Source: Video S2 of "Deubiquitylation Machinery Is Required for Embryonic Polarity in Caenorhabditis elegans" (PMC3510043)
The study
The authors ask what putative deubiquitylating enzymes (DUBs), which remove ubiquitin from proteins, do in the one-cell C. elegans embryo during the period when its anterior-posterior axis is set up. They combine mutants and RNAi with live and fixed imaging.

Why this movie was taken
It shows the cortical actomyosin network in an embryo from a math-33(tm3561) mutant mother treated with usp-47 RNAi, so two related DUBs are lost or reduced. Video S1 is the wild-type control. Green is NMY-2::GFP, non-muscle myosin II heavy chain. Single panel; live confocal stacks, probably shown as projections through the cortex, taken roughly every 30 s during the polarity establishment period, on a cooled stage (about 15-16 °C). The authors note that the GFP photobleaches. No clock or scale bar is visible in the two frames supplied. The paper's figures place anterior at left; this is not stated for the video.

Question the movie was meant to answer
How is cortical myosin organised and distributed over time in this embryo?

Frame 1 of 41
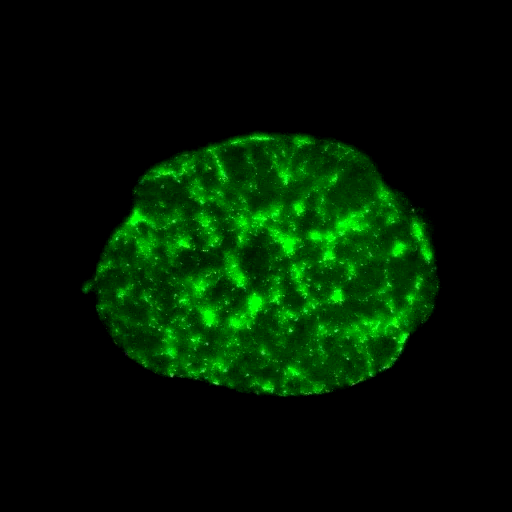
The one-cell embryo is wrapped in a thin actomyosin cortex beneath its plasma membrane, and NMY-2::GFP reports where the myosin II motor has gathered on it. In wild-type zygotes, RhoA, activated by its GEF ECT-2, drives myosin into short-lived contractile foci that pinch the whole surface. A cue from the sperm centrosome then lowers contractility at the future posterior by displacing ECT-2 (PMC9799973), and the cortex flows anteriorly, carrying PAR-3, PAR-6 and PKC-3 while PAR-2 occupies the cleared membrane. The experiment asks whether that network assembles and polarises normally when MATH-33 is mutant and USP-47 is depleted, so that ubiquitin removal from unknown cortical or polarity regulators may fail.

Here the cortex is probably contractile but not visibly polarised. Myosin is clustered into large, uneven foci, some linked by short strands, with myosin-poor gaps between them, and these reach both ends with no cleared pole. The surface is barely folded: the clearest dent, beside a bright focus, is only about 2% of the embryo's length deep. The small labelled bump at one tip, about 3-4% of that length across, may be a polar body, which would mark the anterior, but nothing confirms this and I use it mainly as a landmark. This resembles a normal embryo before symmetry breaking, so one frame cannot separate an early stage from a defect; whether the foci turn over and clear from one pole will.

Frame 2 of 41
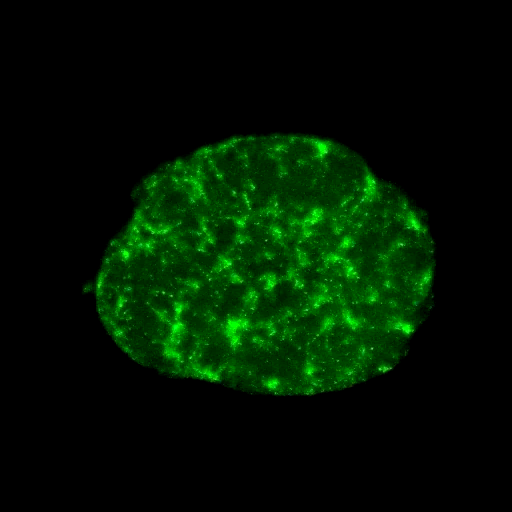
The cortex is remodelling its myosin foci across the whole surface, so the network assembled without MATH-33 and with reduced USP-47 is dynamic rather than frozen. After roughly 30 s, most of the large foci in the middle of the embryo can no longer be matched one to one: compact clusters have given way to smaller, dimmer patches and short strands in new places. In wild-type zygotes, a RhoA oscillator drives pulses of myosin foci (PMC5354522), and the same cycle probably operates here, although at this interval dispersal cannot be separated from foci moving or merging. Some of the dimming may be bleaching.

Myosin also redistributes along the flanks before the surface answers. The dent near the presumed polar-body end loses its bright focus yet does not flatten, so its shape outlasts the myosin there. A shoulder toward the opposite end gains a myosin focus and sharpens slightly while remaining shallow, which would be expected if pulling has only begun. Foci still reach both ends, with no cleared pole or shared direction of flow, so contractility remains unpolarised, which is also normal before symmetry breaking.

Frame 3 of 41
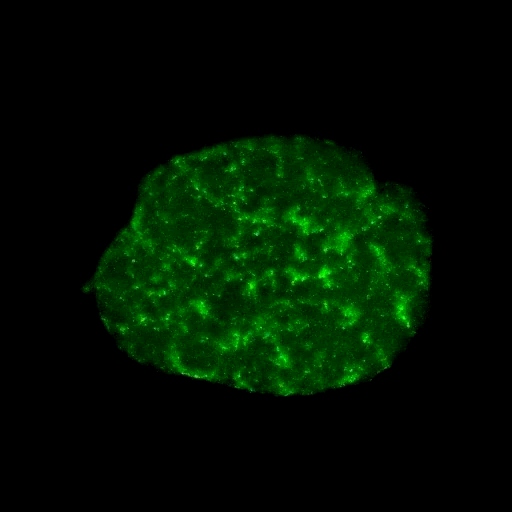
The cortex goes through another round of myosin turnover, so the remodelling continues without MATH-33 and with reduced USP-47. The largest focus in the middle of the embryo has broken up into small, dim patches, and the long strand beside it is largely gone. New compact foci now occupy gaps that held little myosin about 30 s ago. This fits the assembly and disassembly of pulsed contractility, though some foci may simply have moved.

The shoulder opposite the presumed polar-body end has tightened into a sharper cleft, from about 1.5% to 4% of the embryo's length deep, although its myosin focus is no brighter. Because myosin gathered there about 30 s before the membrane folded, local contraction probably draws the membrane in, helped by tension from the patches that extend inward from the cleft. The dent nearer the presumed polar body changes little, so furrowing is decided locally rather than all round the cell.

The larger foci now lie mostly in the half away from the presumed polar body, but with foci still at both ends and no coherent flow, this may be chance rather than polarisation.

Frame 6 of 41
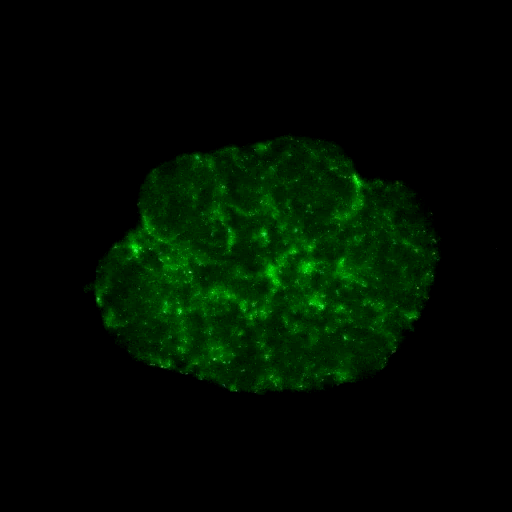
The cortex is still pulsing, but its contraction is now folding the surface more deeply at two places. The flank nearer the presumed polar body has sunk into a pronounced notch over about 90 s, and a curved myosin band runs inward from it. The opposite cleft gained a brighter, hooked band late in the interval. Myosin tension along these bands probably draws the membrane in, although a folded cortex seen edge-on would also look brighter. Wild-type zygotes ruffle too, so furrowing alone is not a defect.

Between the furrows, foci keep forming and vanishing within one or two 30 s steps, without a shared drift. The end away from the presumed polar body lost its large foci early and has regained only small, faint patches, so the bias toward that half noted earlier has not persisted there. This could be the first local loss of contractility, but the opposite end is also sparse, small foci remain at both, and bleaching dims everything. Polarisation is therefore not yet established.

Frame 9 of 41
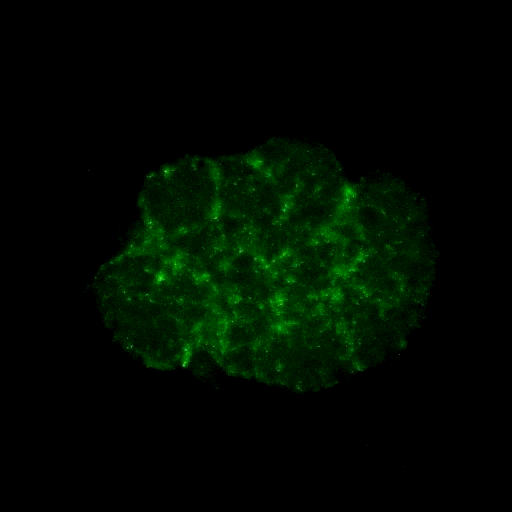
The cortex has folded in at a third site, and here the order of events supports contraction as the cause. Along the flank opposite the older furrows, toward the presumed polar-body end, myosin foci formed beside a barely dented edge. The dent stayed shallow for about 30 s, then deepened abruptly into a notch with a myosin-rich streak on one wall and bands running inward. Because myosin gathered before the fold, edge-on viewing cannot explain all of its signal; local pulling, probably RhoA-driven, is likely.

The older furrows behave differently. The cleft away from the presumed polar body brightened and then dimmed, yet stayed deep while myosin extended inward from it. The notch nearer the polar body widened as its band dispersed into a diffuse patch.

Foci elsewhere still turn over between 30 s steps. Both ends are now sparse, with most myosin between them, so the sparse far end still cannot be read as a cleared posterior; no coherent flow is evident.

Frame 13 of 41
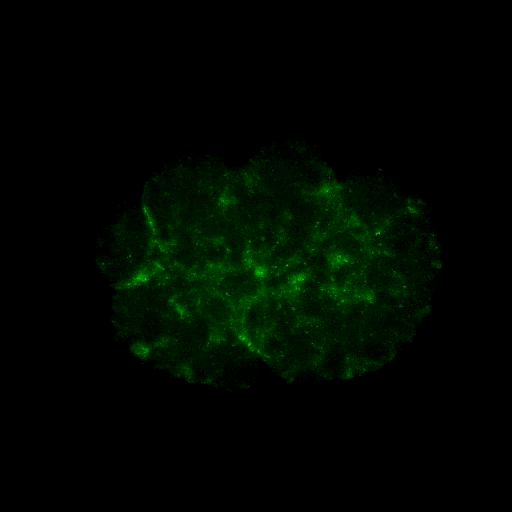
The cortex starts to swirl while it keeps relocating its contractions, yet the cell remains unpolarised. The half nearer the presumed polar body drifts toward the flank with the newest notch, and the other half drifts toward the opposite flank, each by about 0.7% of the embryo's length per 30 s. The embryo's outline does not turn, so the cortex is moving within it. In polarising wild-type zygotes the two halves counter-rotate through myosin-dependent torque (PMC4269833), but there it accompanies a stronger anterior flow. Here the presumed polar-body half instead moves slightly toward mid-embryo and the other half hardly moves along the axis.

The furrows take part in this. The newest notch smooths out within about 30 s as the neighbouring myosin band deepens into a furrow, which then shifts away from the presumed polar-body end by about a tenth of the embryo's length in 90 s. The cleft on the opposite flank moves slightly the other way, and a new shallow notch stays beside it at mid-flank. Local pulling and the swirl probably both contribute.

Near the presumed polar body, a dim lobe swells out of the old broad notch, and two myosin-lined clefts come to flank it. Cytoplasmic pressure probably pushes out weakly contractile membrane between the tense bands. In the middle, myosin passes from a ragged mesh to compact foci. Both ends are still sparse, with small foci along the far rim, so no cleared posterior is evident.

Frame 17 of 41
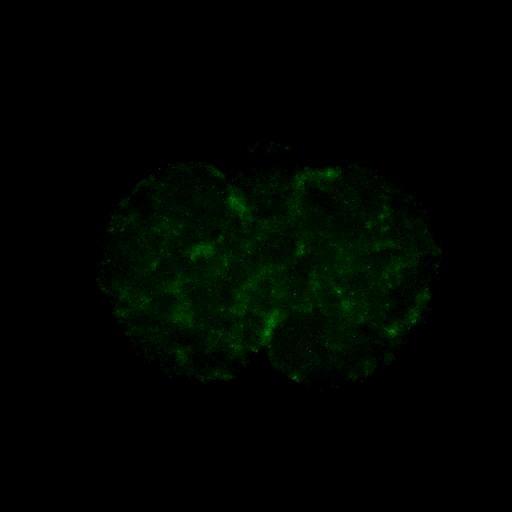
The cortex shifts its strongest contractions from the presumed polar-body end to mid-embryo and keeps swirling, still without clearing a pole. The paired clefts around the dim end lobe lose myosin and flatten within about a minute, and that end rounds up, probably because local tension has relaxed. The two halves continue to drift toward opposite flanks, by about 1% of the embryo's length per 30 s near the presumed polar body and somewhat less in the far half, while net movement along the long axis is negligible.

Meanwhile, a compact focus builds at a notch in mid-flank, then lengthens inward into a myosin band. It roughly faces the persistent furrow on the opposite flank, which opens wider, keeps myosin at its apex and stays nearly in place, as expected near the boundary between counter-moving halves. This pair recalls the wild-type pseudocleavage furrow, but no myosin-rich anterior accompanies it, so I would treat the alignment as chance for now. Beside the new band, membrane with little myosin still bulges outward, visible finally as only a few specks.

Central foci still turn over, mostly into dim patches, with bleaching likely contributing. New foci line the flank near the far end, which weakens the earlier suggestion that this end was losing contractility.

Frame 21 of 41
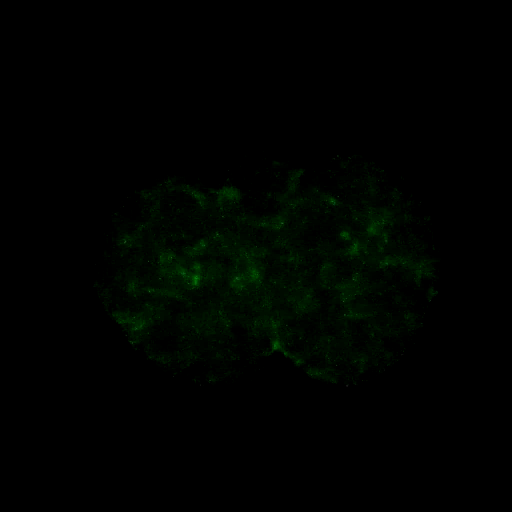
The cortex briefly strings myosin across mid-embryo, then loses the arrangement, while its two halves slide past each other toward opposite flanks. Within about 30 s, the myosin band at the persistent furrow fades and stretches inward as a broken chain of patches toward the opposite flank; about 30 s later the chain is mostly dispersed. It lay near the boundary between the counter-moving halves, which each drift about 1-1.3% of the embryo's length per 30 s, so shear or compression there may have aligned it, but no stable pseudocleavage-like band forms. Movement along the long axis stays near zero.

The furrows persist while their myosin turns over. The persistent furrow loses most of its bright signal, then regains a compact focus at its apex, with myosin along the far-end wall. Residual tension or slow relaxation of the folded cortex probably holds its shape between pulses. On the opposite flank, the two bands join through a sagging myosin line beneath the bulge and then weaken; scattered specks outside it suggest that the myosin-poor bulge is still there.

Foci appear in both halves. The two fifths of the embryo farthest from the presumed polar body still hold nearly 40% of the signal. In the wild-type movie at the same frame the posterior two fifths hold about a tenth, so after roughly 10 min a delay or defect in polarity is more plausible, though the two embryos' starting stages may differ.

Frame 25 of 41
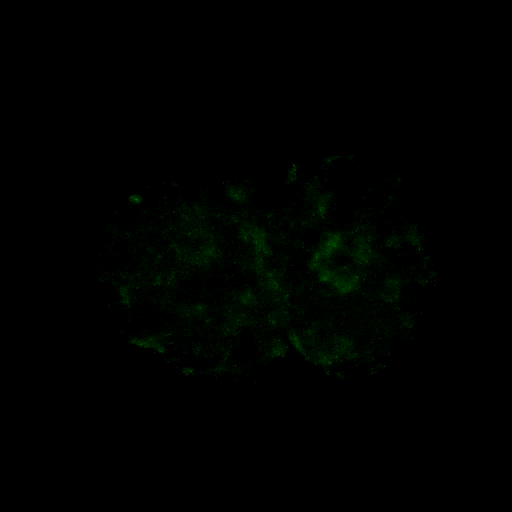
The cortex gathers its clearest myosin into a ring-like cluster in the half away from the presumed polar body, and still swirls rather than polarises. Scattered patches there form an arc, resolve largely into two compact foci around a myosin-poor gap, then spread into an incomplete ring over about 90 s. The arrangement probably reflects neighbouring pulses, although a shallow surface fold could also look ring-like. That half keeps drifting toward the flank opposite the persistent furrow at about 1.3% of the embryo's length per 30 s, and the other half moves the opposite way at about half that speed; neither advances along the long axis.

Myosin at the persistent furrow brightens at the apex, then extends along the far-end wall over about a minute and thins to a streak. The furrow narrows and its apex shifts slightly toward the far end, so redistribution of myosin, by local recruitment or sliding, accompanies its reshaping. The opposite notch keeps its band in place as the band thins.

The strong foci nearer the presumed polar body decay into haze. If that end is anterior, this bias opposes normal anterior accumulation, but small foci remain in both halves and bleaching lowers the signal, so it is not evidence of reversed polarity.

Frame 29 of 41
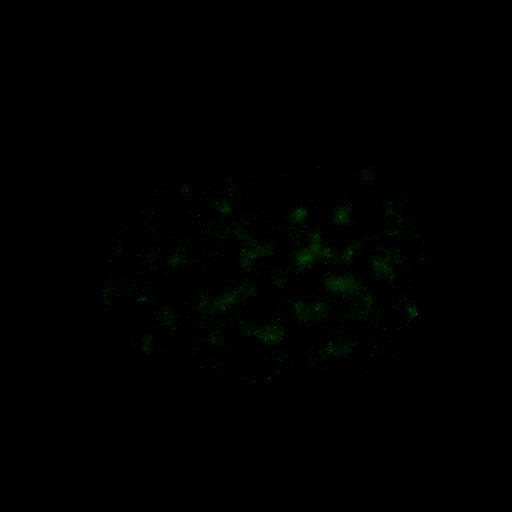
The cortex releases its two facing mid-embryo furrows while its myosin keeps pulsing and its swirl winds down in one half. Over about a minute the persistent furrow loses its myosin-lined walls and opens out, and the opposite notch loses its band, leaving a smoother outline, although the dim rim makes its exact shape uncertain. Local tension has probably fallen enough for the surface to round up.

As the furrows flatten, a broken chain of myosin briefly spans the embryo between their former positions, then splits into separate foci about a minute later. Because this is the second such chain, it may be more than chance; a weak, transient pseudocleavage-like contraction is possible, as is myosin from the unfolding furrow coming into view.

The ring elongates and breaks up within about a minute. New compact foci form in the same half and mostly spread or disperse within 30 s. That half still drifts toward its flank by about 1% of the embryo's length per 30 s, with a slighter drift toward mid-embryo, whereas the half near the presumed polar body has nearly stopped. The larger patches now occupy the middle and the half away from the presumed polar body, but movement along the axis is not shared by both halves and no pole is cleared, so polarisation is still not evident.

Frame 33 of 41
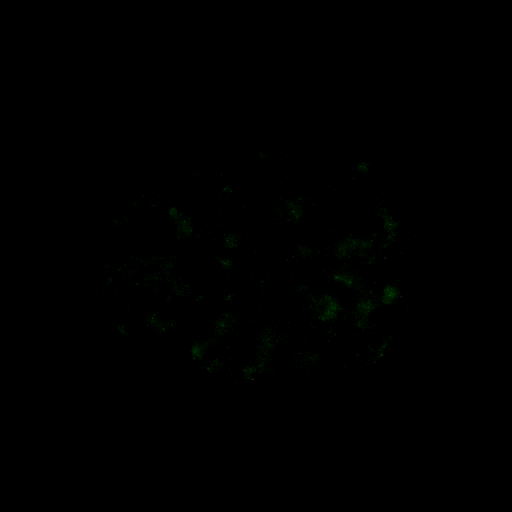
The cortex keeps pulsing in place in the half away from the presumed polar body as its sideways swirl dies away, with no sign of an anterior-directed flow. One diffuse patch there tightens over about a minute to little more than half its area, becoming a compact, round focus that moves only about 2% of the embryo's length, then is gone within the next 30 s, leaving loose strands nearby. Condensation before loss fits actomyosin contraction followed by disassembly, probably within a RhoA pulse. Two neighbouring foci then form and hold their positions for about 30 s while one spreads. Because wild-type polarising flow would carry foci along, these stationary ones argue against flow at this site, although wild-type flow also ends as the establishment phase closes.

Mid-embryo loses its large patches and is sparse by the end, so the chain between the former furrows does not return. Small foci reappear nearer the presumed polar body, and a compact focus forms close to the far end. The cleared region is therefore central, not a posterior domain. The outline stays rounded, suggesting that the remaining foci deform the surface little; bleaching prevents reading the dimming as lower contractility.

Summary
The one-cell embryo's cortex contracts through actomyosin. In wild-type zygotes, RhoA pulses assemble NMY-2 foci until a centrosomal cue lowers posterior contractility and cortex flows anteriorly. Without MATH-33 and with reduced USP-47, this network assembled, kept pulsing and swirled sideways, but did not flow anteriorly or visibly polarise (times at about 30 s per frame).

At the start, large foci covered the surface to both ends, many remodelling within 30 s. From about 2.5 to 6 min, deep myosin-lined furrows formed; at two sites, myosin gathered before the fold, supporting local pulling. From about 4 to 14 min, the two halves drifted toward opposite flanks at about 0.5-1.3% of the embryo's length per 30 s, fading first near the presumed polar body. From about 8 to 10 min, the strongest contractions shifted to mid-embryo, where a myosin chain briefly crossed the cell. Around 12 min, myosin formed an incomplete ring in the half away from the presumed polar body. By about 14 min the facing furrows had opened. From about 16 to 19 min, a few compact foci remained in both halves, the two largest staying nearly in place for about 1.5-2 min; the last frames are too bleached to interpret.

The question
The movie answers the question largely for this embryo. Myosin is organised as dynamic, coarse foci, strands and furrow-associated bands, distributed unevenly but without a stable anterior cap or cleared posterior. Foci reach both ends in frame 1; frames 6 and 13 show contraction and folding at scattered sites; frames 25 and 33 show foci in both halves, with larger ones away from the presumed polar body. The wild-type movie differs: cortex moves anteriorly through about frame 29, averaging roughly 0.5-1% of the embryo's length per 30 s and faster in the posterior half, and by frame 21 the posterior two fifths hold about a tenth of the signal, against nearly 40% in the corresponding part here. No sustained axial flow appeared in this embryo; in frames 9 to 13 one half moved slightly toward the middle instead. This suggests failed or delayed polarisation, with contractility itself present. Unmatched starting stages, the unproven anterior, bleaching and single embryos limit that conclusion, and one embryo cannot separate the two genes.

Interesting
First, the cortex counter-rotated in the same sense as the wild-type control while lacking anterior flow. Chiral flow in wild type needs myosin activity and responds to Rho signalling (PMC4269833), so torque generation may survive when the polarity cue fails. I am fairly confident of the motion, less so of the mechanism; the whole cortex turning inside the eggshell is an alternative. Imaging every few seconds with particle image velocimetry in many embryos, with centrosomes labelled, would test it.

Second, myosin twice spanned mid-embryo between facing furrows, at about 9 and 13 to 14 min, then broke into foci. This could be an abortive pseudocleavage-like contraction where the counter-moving halves meet, or chance overlap and unfolding membrane. My confidence is low. Comparing its position and frequency across many embryos, with membrane and F-actin markers, would test this.

Third, furrows kept their shape while their myosin faded and returned, then opened when the bands were lost. Residual tension or slow cortical relaxation could hold them between pulses. I am moderately confident of the pattern, less so of the mechanism. Laser ablation of a furrow during high and low myosin would test it by comparing recoil.

